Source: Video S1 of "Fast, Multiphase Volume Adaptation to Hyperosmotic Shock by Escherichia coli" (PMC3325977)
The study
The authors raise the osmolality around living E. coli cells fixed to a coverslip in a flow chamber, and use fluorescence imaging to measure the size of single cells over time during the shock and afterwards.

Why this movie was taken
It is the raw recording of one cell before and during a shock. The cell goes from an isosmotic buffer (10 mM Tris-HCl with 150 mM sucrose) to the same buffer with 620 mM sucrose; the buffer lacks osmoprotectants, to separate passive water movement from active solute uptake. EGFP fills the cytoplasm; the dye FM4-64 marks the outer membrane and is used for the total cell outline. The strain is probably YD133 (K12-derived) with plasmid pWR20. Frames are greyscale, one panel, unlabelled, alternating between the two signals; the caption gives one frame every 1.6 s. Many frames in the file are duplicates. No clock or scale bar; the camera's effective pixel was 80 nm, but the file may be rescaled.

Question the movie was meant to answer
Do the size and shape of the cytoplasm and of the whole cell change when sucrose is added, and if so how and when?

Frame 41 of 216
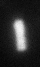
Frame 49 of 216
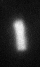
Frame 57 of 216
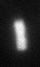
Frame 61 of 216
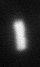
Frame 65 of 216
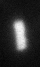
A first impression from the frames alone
The cytoplasm trades length for width at nearly constant volume after water loss has ended. EGFP goes from about 5% to about 18% shorter while its width recovers from about a fifth to about 9% below the starting value. The envelope does not shorten with it. Plasmolysis is usually pictured as water loss pulling the membrane from the wall. Here most polar retraction comes after the fast water loss. I infer that the re-expanding wall carries the attached flanks outward, so a fixed cytoplasmic volume must leave a pole. If so, plasmolysis would be driven by envelope recovery.

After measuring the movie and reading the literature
Shrunken cytoplasm slowly trades length for width
In the one bacterium filmed, after fast water loss to strong sugar solution the cytoplasm spends minutes growing wider and shorter, with little change in estimated volume, and leaves the cell ends while the outer envelope widens again; the source paper already describes and plots this.

The claim needs envelope recovery to be slowed or blocked and volume to be measured in three dimensions. Neither can be done with this movie, and one test that could be run came out against the simple mechanism: envelope width, with fixed flank gap and volume, predicts too much shortening (0.660 of starting length against 0.722 seen). All measurements come from 1 of 1 cell; Video S2 is the same cell.

What is seen is clear. After sucrose arrives, the cytoplasm narrows within a few frames to 80% of its width at 98% of its length. It then widens and shortens, to 91% and 83% by frames 101-110, and to 98% and 72% by frames 201-214. The envelope shortens only during the shock, to about 92%, then regains width and a little length. Gaps open by 2.4 and 6.8 pixels at the two poles and 0.64 pixel at each flank. Four thresholds agree in direction and EGFP is not lost.

How constant the volume is depends on the model. A rounded-cap rod gives 0.646 early and 0.662 late, and fixed volume predicts length from cytoplasmic width better than fixed area or surface does. Lower thresholds, and the area-to-volume conversion in the style of the paper, give falls of up to 14%. Equal-volume synthetic cells of these shapes give a 26% fall by that conversion, so the fall need not be water loss. Constant to roughly 15% is the safe statement.

The cause is inferred. Sucrose entering the periplasm, with the re-expanding envelope carrying attached flanks, fits best, at about 60%. An early lead of envelope width supports it, though not after frame 60, and a step in the dye channel at frame 37 weakens it. Late in the movie the cytoplasm shortens while envelope width nearly stalls, and fluctuations are uncoupled. Inner-membrane rounding or parallel processes remain possible.

The source paper, the nearest work opened, states the exchange of length for width, the roughly constant volume, the polar detachment and the role of sucrose entry, and plots them in Figure 1B. All its other figures were opened and show volume only. A 2013 paper by the same authors could not be opened. What is left is a caution about converting area to volume while shape changes. I score the finding low.

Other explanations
1. Inner-membrane tension rounds the cytoplasm, which pushes the wall out. For: lateral surface falls from 0.785 to 0.707 of start if volume is fixed. Against: the envelope regains length, 0.92 to 0.96, at ends the cytoplasm has left. About 15%.
2. Sucrose entry or wall recoil and cytoplasmic rounding run in parallel. For: near-zero fluctuation coupling, failed envelope-width prediction and late uncoupling. Against: close own-width prediction does not bear on it either way. About 13%.
3. Continued slow water loss. For: 14% fall by the area route, slight fall in Figure 1B, falls at 20% and 30% thresholds. Against: no fall at 50% and 70% thresholds; equal-volume synthetic cells with these shapes give a 26% fall by the area route (0.757 to 0.559), so a fall there is not evidence of water loss. About 9% as main cause; a contribution up to roughly 15% of volume is not excluded.
4. Artefact of focus, bleaching, threshold or tilt. Against: steady total EGFP, same direction at four thresholds, stabilised stage. About 3%; it can alter exact final length.

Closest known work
PMC3325977 (source, opened): nearest. Same cell, same exchange, same order and same proposed origin in sucrose entry. Left as new: the test of fixed volume against fixed area, and the note that an S^1.5 conversion registers a volume fall from shape change alone. PMC8418109 (passages opened): envelope length contraction and plasmolysis after hyperosmotic shock; no cytoplasmic length-for-width exchange in passages read. PMC3686340 (same authors, 2013, on plasmolysis and outer-membrane permeability to solutes): not in the open collection, title seen in a check only; it may contain the causal test.

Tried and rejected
Came out against the reading: envelope width as predictor of cytoplasmic length (0.660 against 0.722); fluctuation coupling (r -0.07 and 0.17); late uncoupling; area-route and low-threshold volumes that fall. Time constants (EGFP length 157, EGFP width 149, FM4-64 width 111 frames) do not order cause and effect. Rejected: fixed-area and fixed-surface models; bleaching and saturation. EGFP intensity as a volume gauge: reports area, not height (inference). A guessed paper id was unavailable; searches in checks gave nothing closer.

